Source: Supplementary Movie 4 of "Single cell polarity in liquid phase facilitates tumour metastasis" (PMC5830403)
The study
The authors examine how single tumour cells are organised when they are detached and in liquid, using human tumour cell lines, patient samples and mouse models, and test whether this organisation matters for attachment, transmigration and metastasis.

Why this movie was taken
It is part of the basic description of how ezrin is distributed in detached cells over time. SkMel2 human melanoma cells expressing ezrin-GFP are kept on a non-adhesive, poly-HEMA-coated substrate; no drug or knockdown is mentioned. Ezrin is a protein linking the plasma membrane to actin. The single panel shows only the ezrin-GFP signal, apparently in a false-colour intensity scale (dark red low, yellow to white high; the scale is not stated in the text). Each frame is a 2D projection of a confocal stack. The printed clock is hh:mm and runs from 03:00 to 08:00; filming starts 3 h after detachment and lasts 5 h, with 31 frames, so about 10 min per frame. Scale bar 100 µm.

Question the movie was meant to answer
How is ezrin distributed within individual detached cells, and does that distribution change or stay the same over several hours?

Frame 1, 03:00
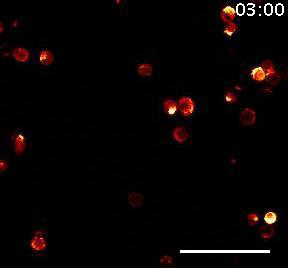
These melanoma cells have lost their substrate and most have rounded up, and several already hold their ezrin at one pole. Without adhesions to pull against, the contractile actin cortex under the membrane sets the shape, and most cells are near-spheres roughly 13 to 19 µm across; one near the left edge is elongated, with ezrin at its tip. Ezrin is known to cycle between a closed cytosolic form and an open form that links the membrane to F-actin, with PIP2 helping to open it (PMC5400502). The GFP reports total ezrin, not its active fraction. In other suspended tumour cells such a pole is strongly folded membrane rich in cortical actin, ERM proteins and PIP2 (PMC6744547), so local enrichment here probably marks membrane tightly coupled to cortex.

The population is mixed at 3 h. In the central pair, one cell concentrates ezrin in a compact cap while its neighbour carries it in patches, mainly along the rim facing away from the contact; the cell below them has a dim, fairly even rim. Two touching cells near the top have caps on their far sides, away from the contact, so contact is not what gathers ezrin there. Overall brightness probably differs with expression level, so asymmetry within a cell is the better guide. In projection, a cap facing the viewer could pass for uniform signal.

The movie will test whether these poles persist, move, dissolve or arise in unpolarised cells.

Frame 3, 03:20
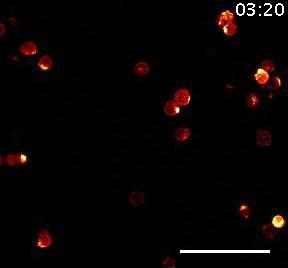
The poles mostly survive these 20 minutes, and their changes of direction look more like whole cells turning than ezrin migrating around the cortex. The elongated cell is the best evidence: its long axis swings through roughly a right angle, yet ezrin stays at the same tip. The capped cell of the central pair also keeps a compact cap. Unattached cells can roll freely, so a stable pole will point in new directions, although in round cells without a second landmark, cortical flow could look the same.

Some asymmetry changes form. The central cell with patches keeps its ezrin on the side away from its neighbour, but the patches narrow into a shorter arc, while the lower-left cell goes from scattered rim patches to one-sided enrichment. Patches could be merging, but rolling can also bring a pole into profile. In the top pair, the lower cell's cap now lies to one side, so facing away from the contact is not a fixed arrangement. The dimmest cells remain without a clear pole.

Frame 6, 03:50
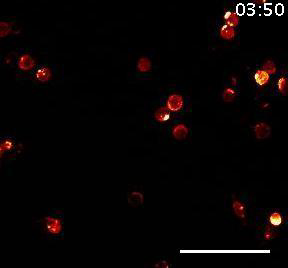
Ezrin poles remain a lasting feature of many cells, while their apparent sharpness depends strongly on orientation. The lower cell of the central pair keeps its compact cap throughout; a small second ezrin patch appears beside it at 03:30 and is no longer distinct by 03:50, so it may have merged or turned out of view. In the top pair, the upper cell goes from a patchy face to an arc by 03:30 and a tight cap by 03:50, while its partner stays capped. Because that upper cell already carried a cap at 03:00, its patchy face was probably the same pole turned towards the viewer, rather than ezrin newly coalescing, although gathering by cortical flow is not excluded.

The small cell to the right of the central pair changes from a speckled face to an edge crescent, as expected if a patchy pole turns into profile. The upper central cell does the reverse: its crescent is still strong at 03:40 and gives way to a nearly even rim in the last 10 minutes, perhaps because its pole turned out of profile. The brightest cell of the right-hand group bears short ezrin-rich projections that become less prominent by 03:50, suggesting its cortex is still remodelling.

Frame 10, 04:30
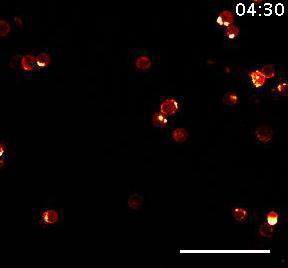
The ezrin poles outlast the turning of the cells. In the lower cell of the top pair, one compact cap travels from the upper left over the top and down to the underside in 40 minutes without spreading, as expected if ezrin is held in a stable cortical domain while the cell rolls, though cap movement through the cortex could look the same. The upper central cell regains its crescent by 04:00, shows it on the opposite side by 04:20 and has a tighter patch by 04:30, as a turning pole would.

Poles are not rigid, however. The cap of its lower neighbour now appears as two spots, and the top pair's upper cell carries separate patches, so linked clusters may split and rejoin. In the left pair, the right-hand cell goes from scattered spots to one cap; it already showed a crescent at 03:20, so turning is at least as likely as coalescence. The elongated cell near the left edge drifts out of view by 04:00. A small cell near the brightly capped one in the lower-right corner is stretched until 04:10 and rounder afterwards, with its ezrin in separate spots. The brightest right-hand cell becomes knobbly again, its ezrin still in many clusters.

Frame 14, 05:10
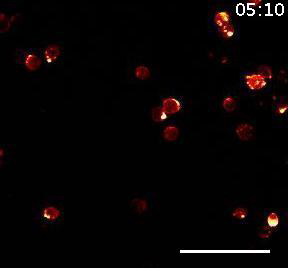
The caps still behave as durable but deformable cortical domains. In the lower cell of the central pair, the two ezrin spots stand clearly apart at 04:40, join by 04:50 and form one compact cap by 05:10. Because both were visible on the cell face, this is better evidence for coalescence than earlier cases, although overlap in projection could mimic it. Linked ezrin-actin clusters drawn together by cortical contractility are a plausible cause.

The brightly capped lower-right cell holds ezrin in the same half throughout, so a pole can persist without apparent turning. The lower-left cell's crescent gives way to a speckled face and returns as a cap by 05:10, probably by rolling. In the left pair the right-hand cell keeps its cap as the two separate, so contact is not needed to maintain it.

Not every cell follows this pattern: the brightest right-hand cell stays knobbly with many clusters, and the dim cell below the central pair shows only a faint, passing crescent.

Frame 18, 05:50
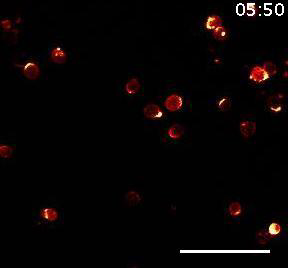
Ezrin polarity now appears in cells that lacked it, while established poles persist. The clearest case is the small capless cell near the lower-right corner: its ezrin is in several separate spots up to 05:00, gathers on one side by 05:20, and from 05:30 forms a single cap that stays on that side. Because the cap then holds its direction, a chance turn is less likely, so clusters are probably coalescing, perhaps through cortical contraction. The brightest right-hand cell likewise gathers a dominant cluster by 05:20; it shifts along the side near its dim neighbour but is still there at 05:50, with smaller clusters around the rim, although the touching neighbour may add signal. The dim cell below the central pair holds a weak one-sided enrichment from 05:20 onward, so its polarity is less fleeting than I suggested. In the left pair, the left-hand cell carries a clear crescent at 05:40 and 05:50.

The small cell right of the central pair alternates between a spot and an edge crescent, as a turning cap would, and ends with a sharp crescent on an otherwise dim cell. The central pair separates, yet the lower cell's cap stays compact. In the top pair, the lower cell's cap swings toward the contact and then away, so contact does not fix its direction.

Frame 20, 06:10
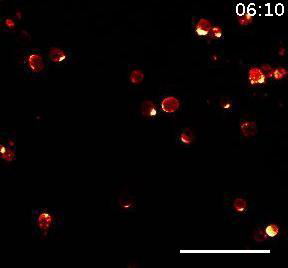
Ezrin polarity extends to cells that seemed to lack it, and the established caps persist through another separation. The dim cell below the central pair sharpens its weak enrichment into a crescent by 06:00 and keeps it on the same side as the cell drifts. An even dimmer cell in the lower middle goes from a faint, nearly even rim to a one-sided spot at 06:00 and a narrow edge streak by 06:10, well above anything its rim showed before, so ezrin may be gathering there, although a weak or poorly oriented pole could have been missed earlier. The small lower-right cell keeps its new cap on the same side.

The top pair parts at 06:00 and lies side by side again by 06:10. The brighter cell's patches become one broad cap, and its partner's signal passes through two spots before one dominates, consistent with coalescence or turning. The brightest right-hand cell keeps its main cluster, now clear of the dim neighbour's contact, so the neighbour's signal is unlikely to explain it.

The lower-left cell becomes speckled again. The upper cell of the central pair has a thin arc on one side at 05:50 and a faint one on the opposite side by 06:10, with a more even rim between, so one-sidedness is not equally visible at all times.

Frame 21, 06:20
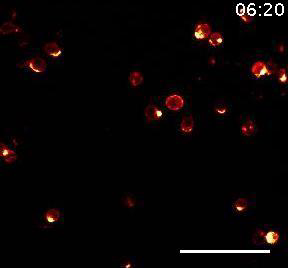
Several patchy cells now show a single ezrin pole, while other cells show that a pole's appearance can still break up. The lower-left cell goes from speckles to one compact cap in 10 minutes, and in the left pair one cell's broken rim signal becomes a long crescent as its partner stays capped. The brightest right-hand cell loses most of its rim clusters and carries a dominant, jagged ezrin mass, which fits contractile gathering of ezrin-rich membrane folds or protrusions. Rolling could contribute, especially in the lower-left cell, which has alternated this way before.

Conversely, the dim cell below the central pair now carries a row of small spots where its crescent was, suggesting that a pole can be built from discrete clusters. The dim lower-middle cell's streak fades to a weak spot, through turning, partial dispersal or a shift in focus. The upper central cell now has a nearly even rim, so it may be unpolarised for now, or have its pole facing along the viewing axis.

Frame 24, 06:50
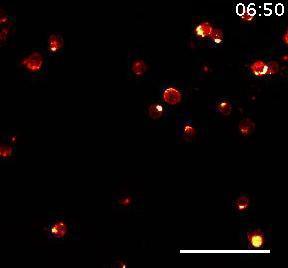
The cells keep their ezrin gathered at one pole even as that pole turns through large angles. In the dim cell below the central pair, the row of spots gives way to a crescent that passes from the underside, along one side, to the top by 06:40. So the apparent break-up at 06:20 was brief, and rolling of the whole cell is the simplest explanation, though the clusters may also have rejoined. The small cell right of the pair alternates again between crescent and spot, ending with its pole on top.

Caps also hold without much turning: the lower central cell and the small lower-right cell stay compactly capped on the same sides, and the top pair's lower cell resolves from two spots to one cap by 06:30 and keeps it. The brightest right-hand cell retains its dominant mass but reshapes it into a bent band, so that cortex remains deformable. The brightly capped corner cell shows as an almost full bright disc at 06:50, probably with its cap turned to the viewer, beside a much dimmer neighbour.

Against this, the left pair's lower cell loses its long crescent by 06:30 and shows only weak patches afterwards, through dispersal or a pole turned out of profile. The upper central cell, nearly even until 06:40, shows a thin arc along its upper rim at 06:50.

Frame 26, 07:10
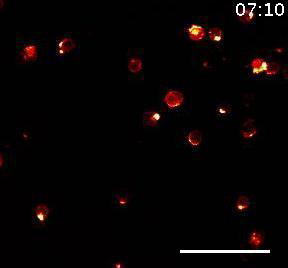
The cells still hold their ezrin in poles that turn and reshape. In the dim cell below the central pair, the top cap shifts to the side, then becomes a long crescent around the side and underside, as a turning, broad pole would look, though ezrin could also be spreading along the cortex. The left pair's lower cell regains a crescent at 07:00 and a brighter face patch by 07:10, which favours reorientation over lasting dispersal at 06:50. Its partner's cap, however, divides into two patches on the same side. The top pair separates without loss of either pole.

The brightest right-hand cell's band becomes lumpier, probably through remodelling of ezrin-rich folds or protrusions.

The brightly capped corner cell slips past its dim neighbour by 07:00 and is absent at 07:10, leaving that neighbour with scattered ezrin spots. The two have lain side by side since the start, so this is a separate cell leaving, most likely out of the imaged volume, not ezrin dispersing from a pole. The dim lower-middle cell holds a one-sided spot in both frames, now far brighter than its rim was in the first hours, so even this weakly expressing cell has probably gathered ezrin.

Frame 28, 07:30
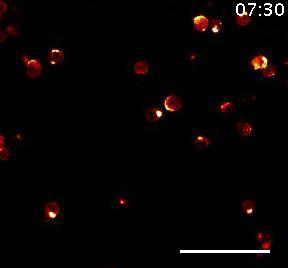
The upper cell of the central pair again shows a clear ezrin pole: its nearly even rim gives way to a crescent by 07:20 that stays on the same side through 07:30. This is the most one-sided it has been, exceeding the crescents it carried in the first hours. Its pole may have faced along the viewing axis in between, although a broad domain could also have regathered. The top pair's brighter cell and the left pair's lower cell likewise turn a face patch into a rim arc, as rolling would produce.

The caps of the lower central, lower-left and small lower-right cells stay compact, so their cortical domains persist; the dim lower-middle cell also keeps its spot. Others are less unified: the left pair's other cell keeps a long arc and a separate spot, and the brightest right-hand cell goes from a mass along one side to jagged signal around much of its rim, through turning or redistribution.

The dim cell left behind in the lower-right corner looks like two small bodies, each weakly labelled. It could be blebbing, dividing its signal between clusters, or lying partly out of focus; nothing here reports cell death.

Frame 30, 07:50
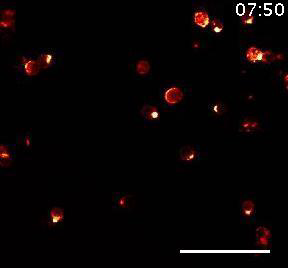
The cells keep their ezrin poles as they turn, close to eight hours after detachment. The dim cell below the central pair shows this best: its compact cap passes from the upper left over the top and down to the lower right in 20 minutes without spreading, as a rolling cell with a stable cortical domain would look. The small cell right of the pair flips its crescent to the opposite edge, while the lower central and small lower-right caps barely change.

Clusters also appear to join. In the left pair, one cell's arc and separate spot become neighbouring spots by 07:40 and one elongated cap by 07:50, through coalescence or turning. The brightest right-hand cell again concentrates its jagged signal in one mass, now against its dim neighbour, where overlap may add brightness.

The upper central cell's crescent becomes weaker and longer at 07:50, through spreading along the cortex or a partial turn towards the viewer. The evenly dim cell above it still shows no pole. The dim cell in the lower-right corner now forms a lumpy ring, so it is still one rounded cell with ezrin in scattered clusters.

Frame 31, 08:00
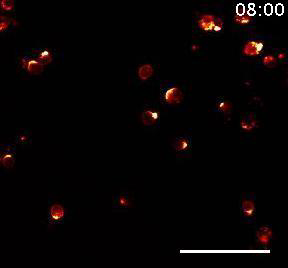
The cells end the movie, eight hours after detachment, with ezrin still gathered at one pole in most of those bright enough to judge. The upper central cell's weak, long arc becomes a shorter, brighter crescent on the same side while the rest of its rim dims, as regathering or a slight turn would produce. The brightest right-hand cell now carries its dominant mass on a free edge, clear of its dim neighbour, and the opposite cortex is smoother, so overlap did not create that mass.

The lower central, small and small lower-right cells keep their caps on much the same side, and the top pair meets again without losing either pole. The evenly dim cell still shows only a uniform rim, and the dim cell in the lower-right corner stays lumpy.

Over five hours, ezrin polarity persists without substrate adhesion, and some cells that began with scattered spots or even rims end with one pole, although individual domains turn and reshape. Ten-minute projections cannot fully separate rolling from cortical flow.

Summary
Detached SkMel2 cells stay mostly rounded, and many gather ezrin into a cortical pole, probably where membrane is strongly coupled to actin. Ezrin is known to link the two, but GFP reports total ezrin, not its active form. At 03:00 some cells already have caps, while others show patches or a nearly even rim. The lower cell of the central pair stays capped; its cap appears as two spots at 04:30, is compact again by 05:10 and then keeps much the same side to 08:00. Other poles change direction between frames, most simply because unattached cells roll, although cortical flow could contribute. Some cells gain a pole. A small lower-right cell has separate spots until 05:00 and one cap on a constant side from 05:30 to the end; the dim lower-middle cell goes from a faint even rim to a spot first seen at 06:00 and bright from 07:00. The lower-left cell and the dim cell below the central pair also become more one-sided on average. The upper central cell alternates: crescents that change side until 05:30, mostly an even rim or thin arcs until 07:10, then its strongest crescent. The brightly capped cell in the lower-right corner is gone by 07:10, probably out of the imaged volume, leaving its dim, spotty neighbour.

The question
Largely answered for persistence, partly for dynamics. Ezrin is unevenly distributed in most cells bright enough to judge, usually as a cap, crescent or cluster group at one side, and this asymmetry can last for hours, as in the lower central cell and the top pair's smaller cell. The pattern is not fixed: caps divide, rejoin, broaden and change direction, and some appear in cells that first looked unpolarised. One dim upper-middle cell keeps a nearly even rim apart from brief weak spots. Projection and ten-minute sampling prevent a clear separation of rolling from ezrin movement, or a firm count of polarised cells.

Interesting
1. Poles may form from clusters that gather. The small lower-right cell's spots become one cap between 05:00 and 05:30 and stay together for two and a half hours; the lower central cell's two spots also join. This could mean that contractility draws ezrin-actin clusters together; in suspended liver cancer cells, blocking myosin II reduced such polarity (PMC10300155). Moderate confidence, since overlap in projection is possible. Fast 3D imaging with an actin marker, with and without myosin II inhibition, would test it.

2. Contact with neighbours does not appear to be needed to maintain the pole or to fix its direction. Caps survive when pairs separate and do not keep a fixed relation to the contact when cells touch. This suggests a cell-intrinsic pole. Low to moderate confidence, because earlier contacts are unknown, and in another movie of this study a newly divided cell carries ezrin beside its sister contact for a while. Single cells isolated in non-adhesive microwells from the moment of detachment would test it.

3. Cells differ in polarity and in how much they turn. The upper-middle cell keeps an even rim while others form strong caps, perhaps reflecting cell-cycle stage, cortical tension or ezrin activation; and some caps hold one direction for hours while neighbouring caps swing every ten minutes. Low confidence, because weak expression could hide a pole. Endogenous and phospho-ezrin staining, with expression and cell-cycle markers, would help distinguish these.

